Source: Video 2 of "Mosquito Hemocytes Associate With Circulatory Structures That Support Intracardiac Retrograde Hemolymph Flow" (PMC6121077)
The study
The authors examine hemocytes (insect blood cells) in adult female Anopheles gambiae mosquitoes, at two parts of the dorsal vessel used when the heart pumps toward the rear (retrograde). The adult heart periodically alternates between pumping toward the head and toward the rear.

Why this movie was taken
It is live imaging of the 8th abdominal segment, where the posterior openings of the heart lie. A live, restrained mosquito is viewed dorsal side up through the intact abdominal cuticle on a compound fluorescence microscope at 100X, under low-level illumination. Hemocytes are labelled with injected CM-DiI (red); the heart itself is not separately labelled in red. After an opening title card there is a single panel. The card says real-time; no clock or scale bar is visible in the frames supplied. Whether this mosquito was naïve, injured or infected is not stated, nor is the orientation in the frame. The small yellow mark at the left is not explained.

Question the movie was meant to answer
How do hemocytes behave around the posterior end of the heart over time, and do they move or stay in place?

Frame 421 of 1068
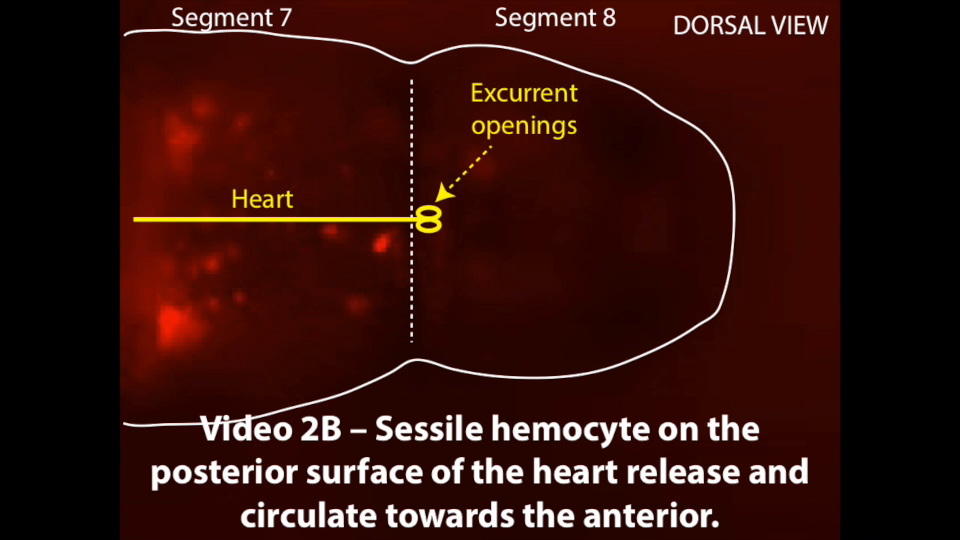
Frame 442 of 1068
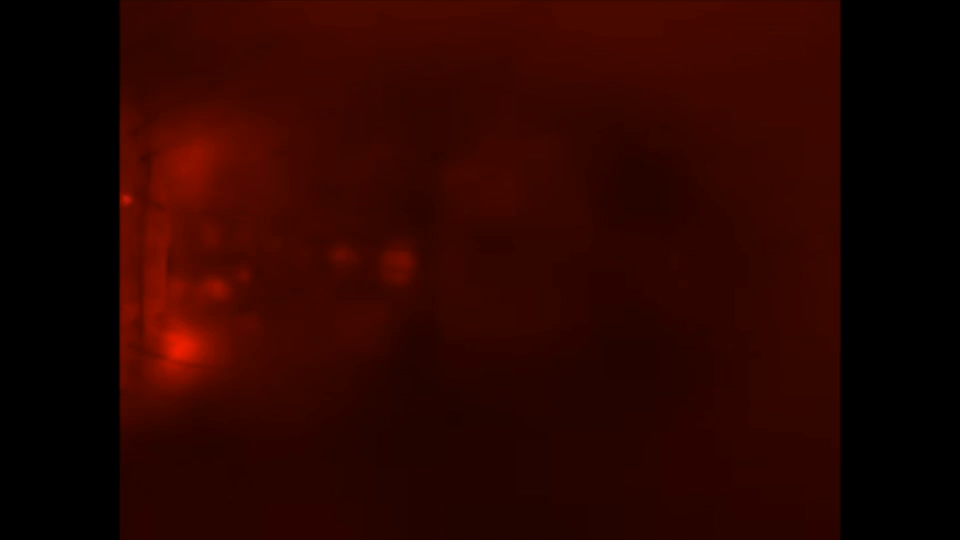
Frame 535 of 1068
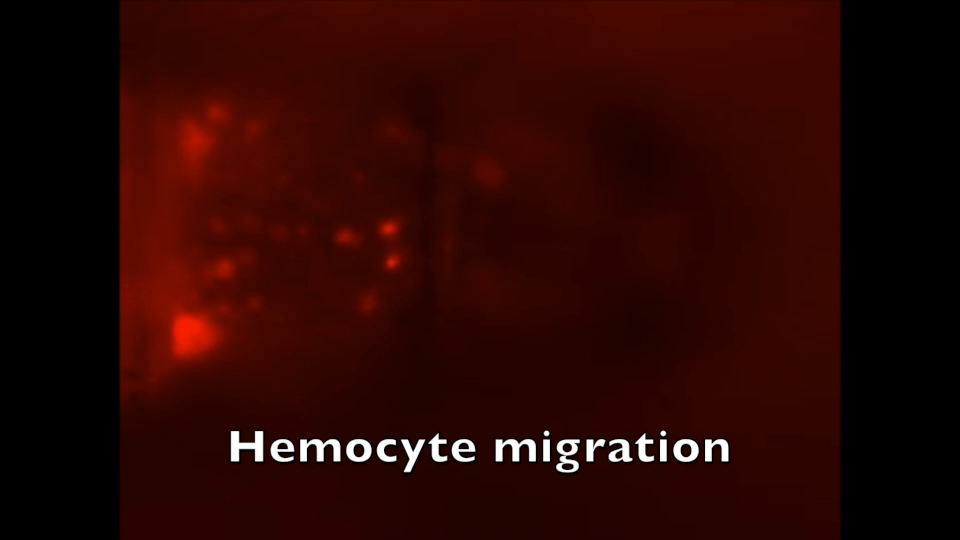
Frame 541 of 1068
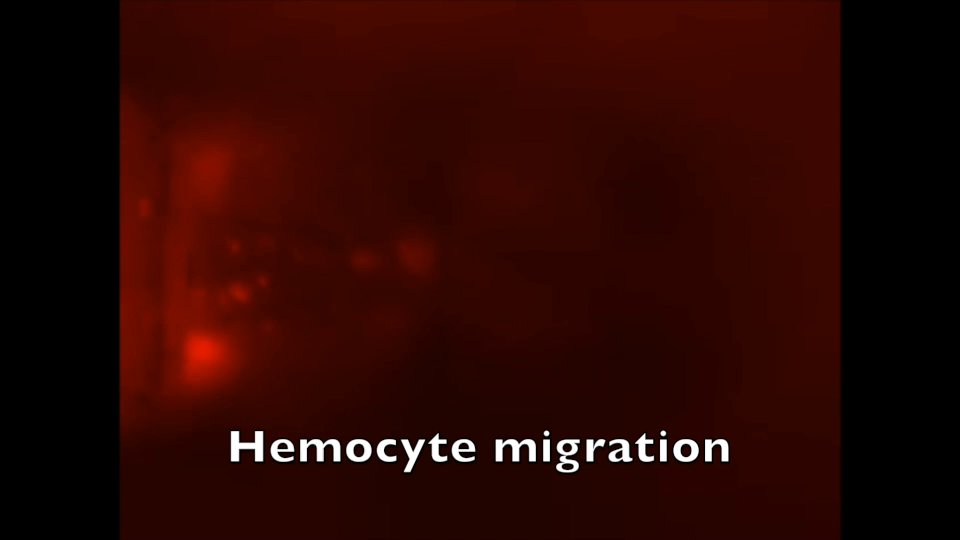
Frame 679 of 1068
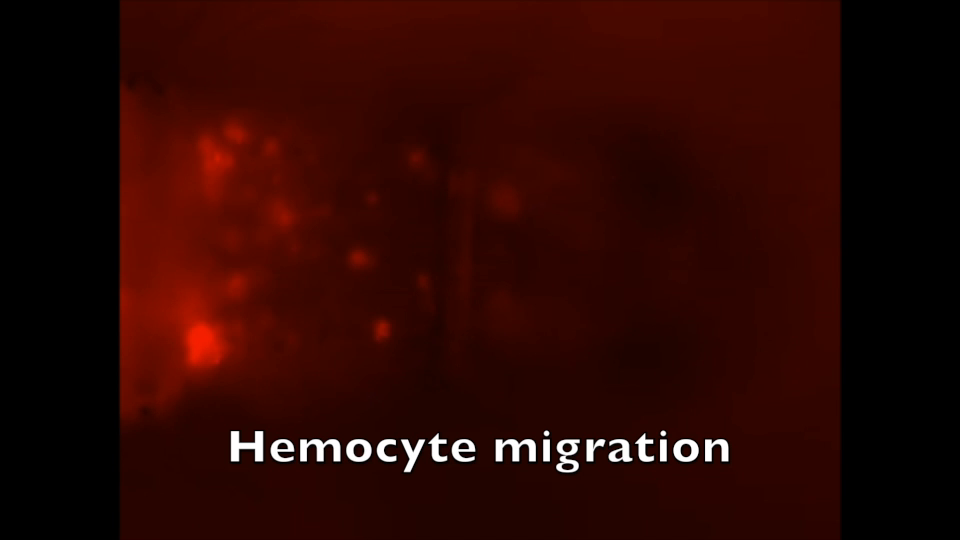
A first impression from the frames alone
The swinging cell alternates between two places across the midline, so it may be trapped in the heart's outlet and not attached to its outer surface. Seen: one signal goes back and forth between two fairly repeatable places on either side of the heart's axis (548 against 579), sometimes recorded at both at once (535, 853), while the neighbour barely moves. The authors' caption puts the cell on the outer surface. Established: the outlet is a pair of openings at the rear of the heart. Inference: a cell caught in the terminal chamber or valve region and pushed toward alternate openings would also flip between two positions, and its 'release' would then be a delayed exit. A surface cell on a long tether in pulsed flow remains equally possible, and the openings are drawn slightly farther rearward than the cell. The heart wall is unlabelled, so inside and outside cannot be told apart.

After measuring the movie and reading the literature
One blood cell flips beside the mosquito heart
Near the rear of one live mosquito's heart, one blood cell flips for about two seconds between two spots and later drifts slowly toward the head, but nothing in the movie shows whether it was inside the heart's outlet or outside the heart.

Two tests the claim needs cannot be run on this movie: locating the cell relative to the heart wall, and matching each flip to a heartbeat. Whether the cell was trapped in the outlet is therefore untested.

What is seen is one cell in one mosquito. Near the rear of the heart it flips between two stops, 32-34 pixels apart in sharp images, while its sessile neighbours keep their spacing. The file repeats each camera image for 6-8 frames, so the stretch named holds 20 images, and the behaviour occupies 7 of them, between frames 525 and 579. Both spots are lit in three, one alone in three, and one image has a faint second streak. In the ten images before that, the cell is out of focus and wanders. The later tracked pass is a replay.

It is most likely a single cell. Each stop empties when the other is filled, both are empty after it leaves, and summed light in the double images fits one cell and falls well short of two. Near-full peak heights in one double image count the other way unless the display curve explains them.

The claim that the stops lie on opposite sides of the midline does not hold on the authors' drawing: one is on the heart line, the other about 35 pixels aside. I first also counted the distance to the drawn openings against the outlet. That failed a check: in the other rear-end recording, the authors' cross for an exiting cell sits at the same distance ahead of the drawn openings. The paper also shows paired openings with a spacing of the right order.

Afterwards the cell rests almost over a neighbour, then moves headward at a net 85 pixels per second, about 0.1 mm/s on a scale borrowed from another animal. Flow inside this heart exceeds 8 mm/s; hemocoel flow is about 0.3 mm/s, and rearward beats push hemolymph forward outside the heart in pulses. That suggests the cell was outside once released. It does not place it during the flips, and its path returns to the drawn axis.

The paper states that sessile cells on the posterior surface are released and tracks this cell, without describing the flip (all figures viewed). I lean to a loosely held outer-surface cell (about 50%), with outlet trapping about 27% and a free cell in the outflow about 17%. The only new item is the flip of one cell, so interest is modest.

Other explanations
1. Trapped in the terminal chamber or outlet (first reader), about 27%. For: paired rear openings about 30 micrometres apart (Figure 1D), same order as the A-B spacing (about 40 micrometres, rough scale). Also for: in recording 2A the authors' cross for an exiting cell stops at (443,192), about 10 px off the drawn axis and about 49 px ahead of the drawn opening at about (492,205), the same place relative to the drawing as A; so A and B lying 50-60 px ahead of the drawn openings does not count against this. Against: the stops are on-axis and to one side, not left and right; the earlier wander is not two-state; slow forward departure.
2. Unattached cell in the outflow swirl just outside the openings, about 17%. For: published pulsed flow; wide wander. Against: repeated sharp stops.
3. Two cells in turn, about 5%. Against: emptied sites and summed light. For: near-full peaks at 539.
4. Frame blending or compression ghost, about 1%. Against: other spots in doubles are single and sharp, and the image is stable through its repeats.

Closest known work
Nearest: PMC6121077 (source, opened): the same cell reported as sessile, then released. Left as new: only the two-stop flip of this one cell, undescribed there.
PMC2944847 (opened at passages): beads in A. gambiae, pulsed forward flow outside the heart; supplies speeds; no held hemocyte.
PMC3510235 (opened at passages): periostial hemocytes migrate at 1.2 micrometres/s; lumen flow about 8 mm/s; no swinging cell in the passages read.
PMC3660217 (opened at passages): circulating and sessile census; no such motion in the passages read.
Sigle and Hillyer 2016 (attachment and detachment at periostial regions, cited by the source) did not appear in the searches and was not read. Seven searches showed no title or opening on a hemocyte trapped in an insect heart outlet or swinging on a tether; this covers titles and abstracts only.

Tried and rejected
Tracked pass as a repeat: replay. Peak height to count cells: misleading under the display curve; used emptied sites and summed light. Distance ahead of the drawn openings as evidence against the outlet: withdrawn after the 2A check. Off-axis departure as proof of being outside: withdrawn, the cell returns to the axis. Fast 2A transit (313 px jump of the cross) as an in-heart speed: not relied on, because the start point is only a faint difference in the clean pass. Beat-locking: sampling too slow, not attempted. Video 1: wrong end of the heart.

